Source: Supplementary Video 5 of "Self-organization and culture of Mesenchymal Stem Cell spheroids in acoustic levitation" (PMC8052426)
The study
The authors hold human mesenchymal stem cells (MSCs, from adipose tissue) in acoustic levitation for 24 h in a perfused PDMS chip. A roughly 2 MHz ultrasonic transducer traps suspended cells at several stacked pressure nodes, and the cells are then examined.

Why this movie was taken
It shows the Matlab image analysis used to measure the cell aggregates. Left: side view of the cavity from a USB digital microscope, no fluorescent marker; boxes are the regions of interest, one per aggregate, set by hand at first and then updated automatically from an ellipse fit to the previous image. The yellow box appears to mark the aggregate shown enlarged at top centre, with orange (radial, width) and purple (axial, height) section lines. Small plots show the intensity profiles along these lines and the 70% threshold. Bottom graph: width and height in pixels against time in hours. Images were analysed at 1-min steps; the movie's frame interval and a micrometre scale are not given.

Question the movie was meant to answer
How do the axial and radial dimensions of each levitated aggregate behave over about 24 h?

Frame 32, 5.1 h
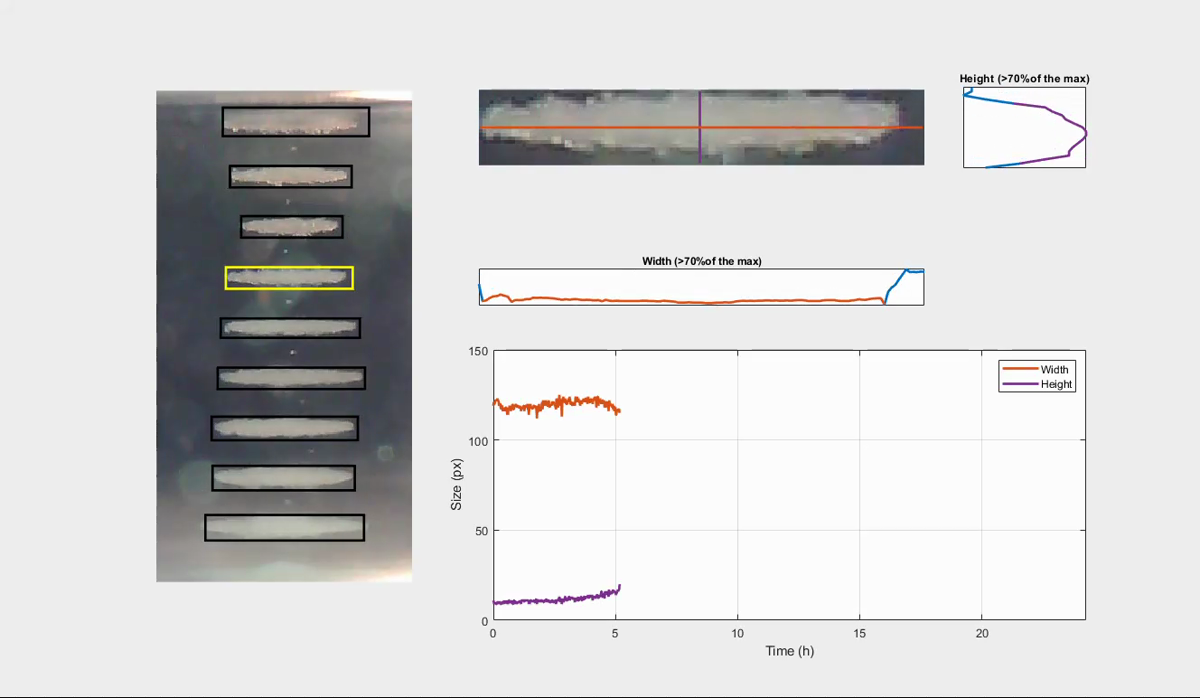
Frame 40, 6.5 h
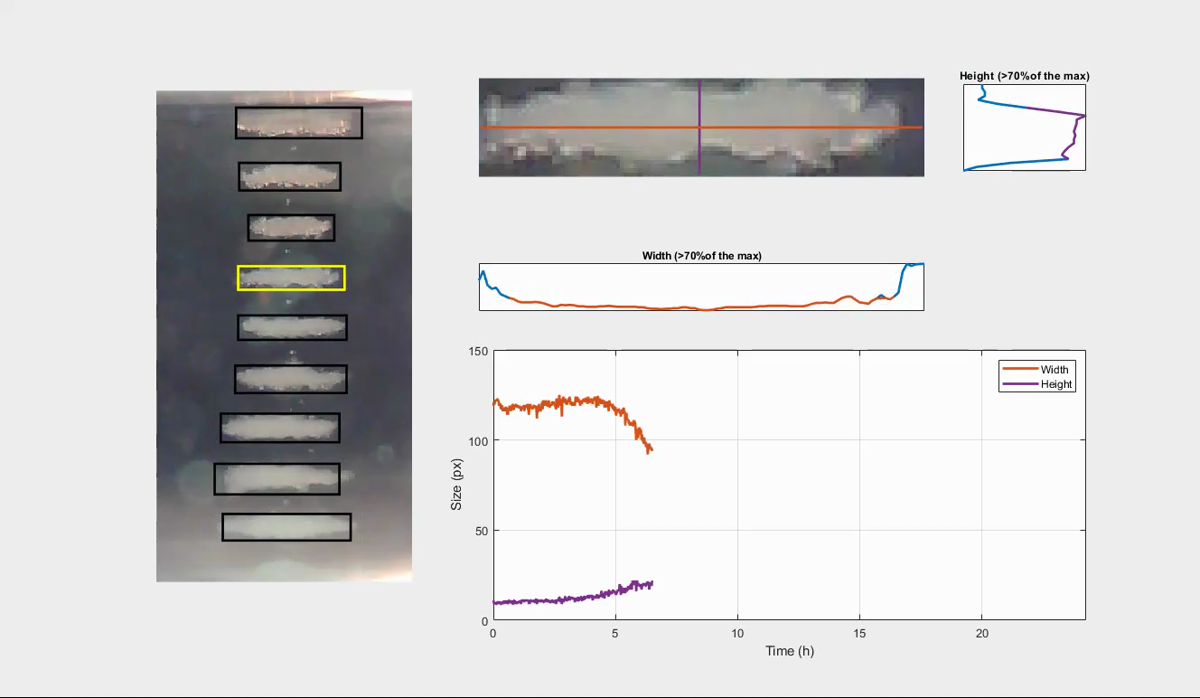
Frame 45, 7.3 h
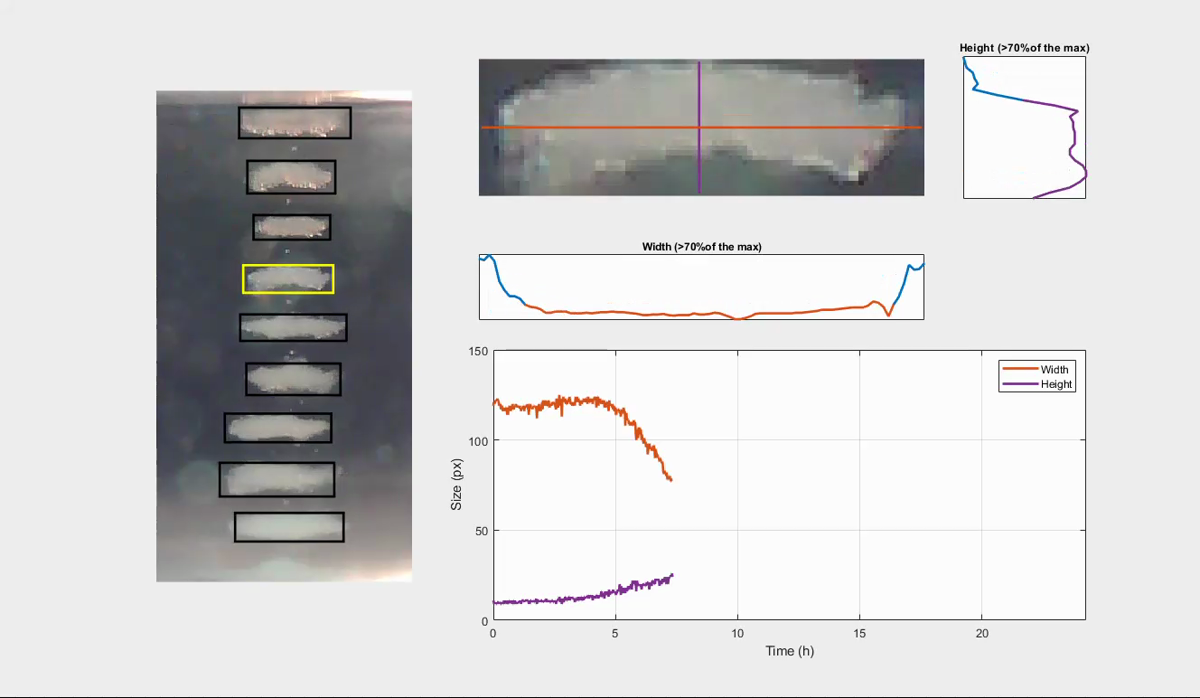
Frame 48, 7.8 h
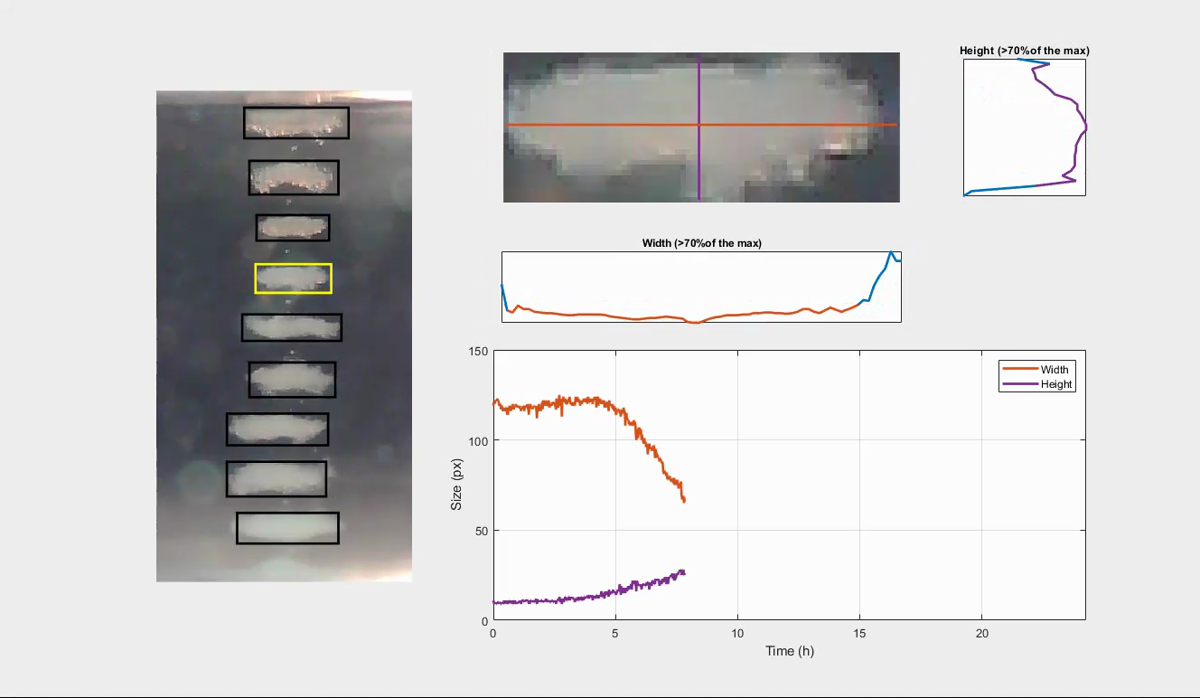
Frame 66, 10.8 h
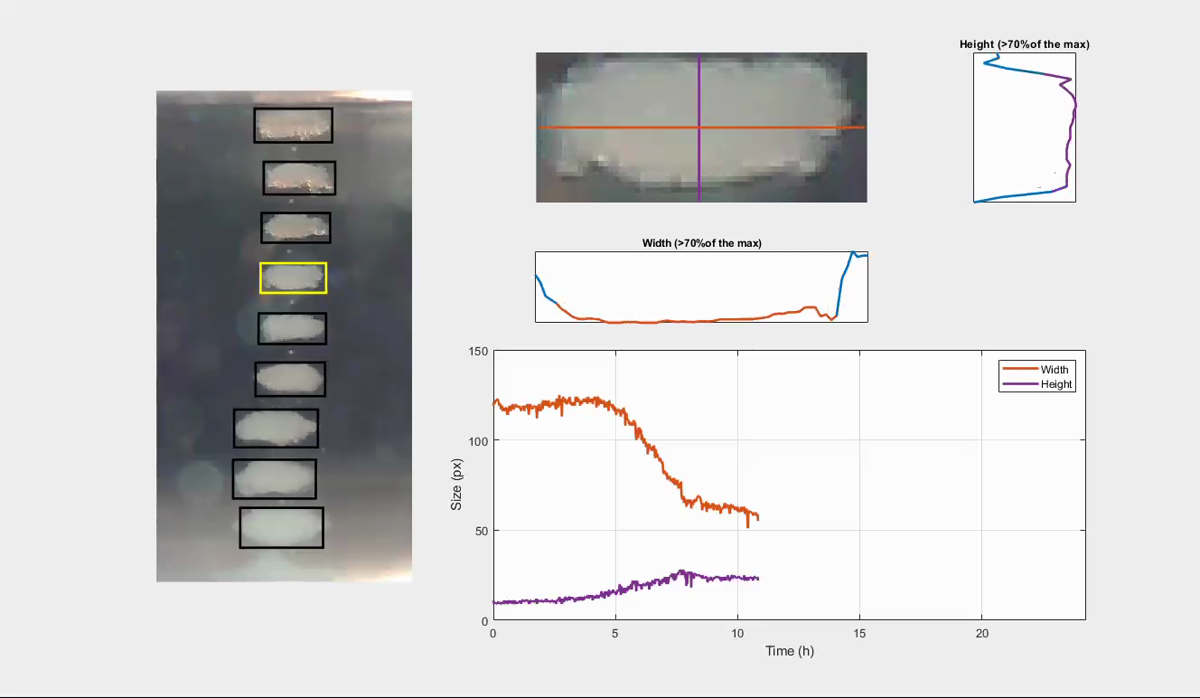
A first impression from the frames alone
Two neighbouring layers contract one-sidedly and settle off the common axis. Seen: all layers start nearly centred on one vertical line. While contracting to about 7.4 h, the third- and second-lowest layers retract one edge two to three times farther than the other, so their centres shift by very roughly 0.1 mm. The lowest and the narrow upper layers draw in almost symmetrically. The third-lowest remains displaced at 24 h, leaving a step in the column between it and the layer above. The notes described only later drifts. Inference: each node may have its own lateral trap minimum, which a broad loose layer spans but a compact body must choose. Alternatively cell density or contractility was uneven within those layers, or one edge was held by flow or wall streaming. The first reading makes aggregate position a probe of the radial field.

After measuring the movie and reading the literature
Levitated stem-cell clumps drift off the common axis
In one run, three of eight measured layers of stem cells held in a stack by ultrasound ended about 0.15-0.25 mm to one side of the others after 24 h, and in a second run the stack also went crooked but only after the sheets had contracted; the cause was not tested.

The tests that would give a cause (bead map of this chip, repeats, second view, contraction blocked) cannot be run on these movies, and one test of my preferred mechanism came out against it. What follows is chiefly description.

The first reader saw two low layers pull in from one side and stay off the common line. The tissue shows part of this. Video 3 is the same run without boxes and with a scale bar, and the camera was steady to about 0.3 px sideways from 1 to 24 h. At 7.4 h, 2 of 8 measured layers had shifted more than 45 um: the third-lowest by 117 um, with edge retreat three to one, and the second-lowest by 49 um. At 24 h, 3 of 8 lay 151-247 um left of the upper column.

The wording needs correction. Measured from 4 h, when contraction begins, the edge ratios are 1.95 and 1.31. The third-lowest began shifting earlier, as a wide sheet. The second-lowest was already 59 um off at 0.5 h. The lowest, symmetric at first, ends furthest away.

Video 2, the one independent cell run, does not repeat the one-sided contraction. Its sheets halve in width with centroids aligned to 6-9 um. The column goes crooked later, reaching a spread of 136 um, and 6 of 7 layers move more than 100 um after 8 h. One body steps 0.29 mm near 17.4 h and ends against its neighbour. Bead sheets mostly stay in place, but 1 of 7 ends 60 um off in 93 h.

Two further measurements limit any mechanism. At mean widths near 500 um, layer spread is 75-90 um in run 1 and 9 um in run 2, so size alone does not decide. Specks between layers are an unreliable axis: nearly fixed in 2 of 6 gaps in run 2, but in run 1 they follow the layers in 4 of 7 gaps, oppose them in 2 and show no relation in 1.

My leading account, weak and slightly asymmetric lateral trapping that fails to centre compact bodies, is inference at about 35%. Separate node minima (30%) and uneven sheets (20%) stay open; the mass proxy used against the latter is weak.

The paper pictures a crooked column in Fig. 1b without comment and plots only size. That lateral field structure moves levitated aggregates is known from PMC6266922. What remains new is a measured time course in two runs: real, modest, and perhaps more about the trap than the cells.

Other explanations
1. Each node has its own lateral minimum that a compact body must choose (first reader), about 30%. FOR: different resting offsets in run 1; the speck beside the third-lowest is itself off axis (207 against about 180 px above). AGAINST: run 2 compacts on one line and leaves it later; bodies keep moving and the second-lowest of run 1 turns back after 16 h. A slowly changing field would rescue it. Untested: no bead map of this chip.
2. Uneven cell density or contractility, about 20%. FOR: second-lowest is thicker on the left at 6-7.4 h (left/right area 1.47, 1.32). AGAINST: a chord-weighted mass proxy also moves, 183 to 167.5 and 176 to 167 px by 7.4 h, and the third-lowest is nearly balanced (0.98-1.12). The proxy is weak: its own volume falls by about a quarter in these layers over that time (and by half in the lowest), and it cannot see density or depth, so this rival is not excluded.
3. An edge held by flow or streaming, about 10%. AGAINST: both edges move and the shift starts before contraction; the paper states that 20 uL/h perfusion does not disturb the aggregates. Flow was not measured.
4. Camera drift or loose boxes, or another viewing artefact, about 5%. Drift and boxes excluded; one projection only.

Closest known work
Nearest opened: PMC6266922 (review of ultrasonic tissue modelling, opened). It shows that a levitated chondrocyte aggregate moves laterally when the drive frequency is swept, because the lowest-potential position changes, and says streaming drag can oppose trapping. Same: lateral position set by lateral field structure. Differs: driven sweep, a single aggregate, no stack or compaction. Left as new: only the measured time course, in two runs, of a stack losing its common line at fixed drive.
PMC8052426 (source, opened): pictures the crooked column in Fig. 1b, does not measure it.
PMC10197840 (MSC spheroids by acoustic levitation, opened by keyword passages): spheroid size limited by the wave; nothing on lateral drift in those passages.
PMC5856742 (bacterial clusters, opened by keyword passages): lateral capture in a nodal plane; no off-axis settling in those passages.
PMC7074662, PMC6523525 and PMC11051894: abstracts only. Ten searches in openly licensed papers only; specialist acoustics journals may hold closer work.

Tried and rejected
A common size threshold for leaving the axis: not supported. Specks as a fixed reference axis: holds in 2 of 6 gaps in run 2 and fails in run 1, so withdrawn as a general claim. My first segmentation failed once bodies touched and was replaced. In run 2 the lowest measured layer mis-segments near 19.5-20.7 h and the top one early and near 7 h; both are outside the SD. The tracker in run-2 gap 5-6 jumped to tissue after about 20.5 h; peak lists show the speck unmoved at 535-539 px. Half-maximum widths of the fourth- and fifth-lowest layers in a check are noisy and not used. Beads are an imperfect control (another chip, wider sheets): 1 of 7 layers shifts up to about 72 um and others reach about 43 um transiently in the sampled times. Whether the same node always shifts cannot be tested: chip identity is not given.

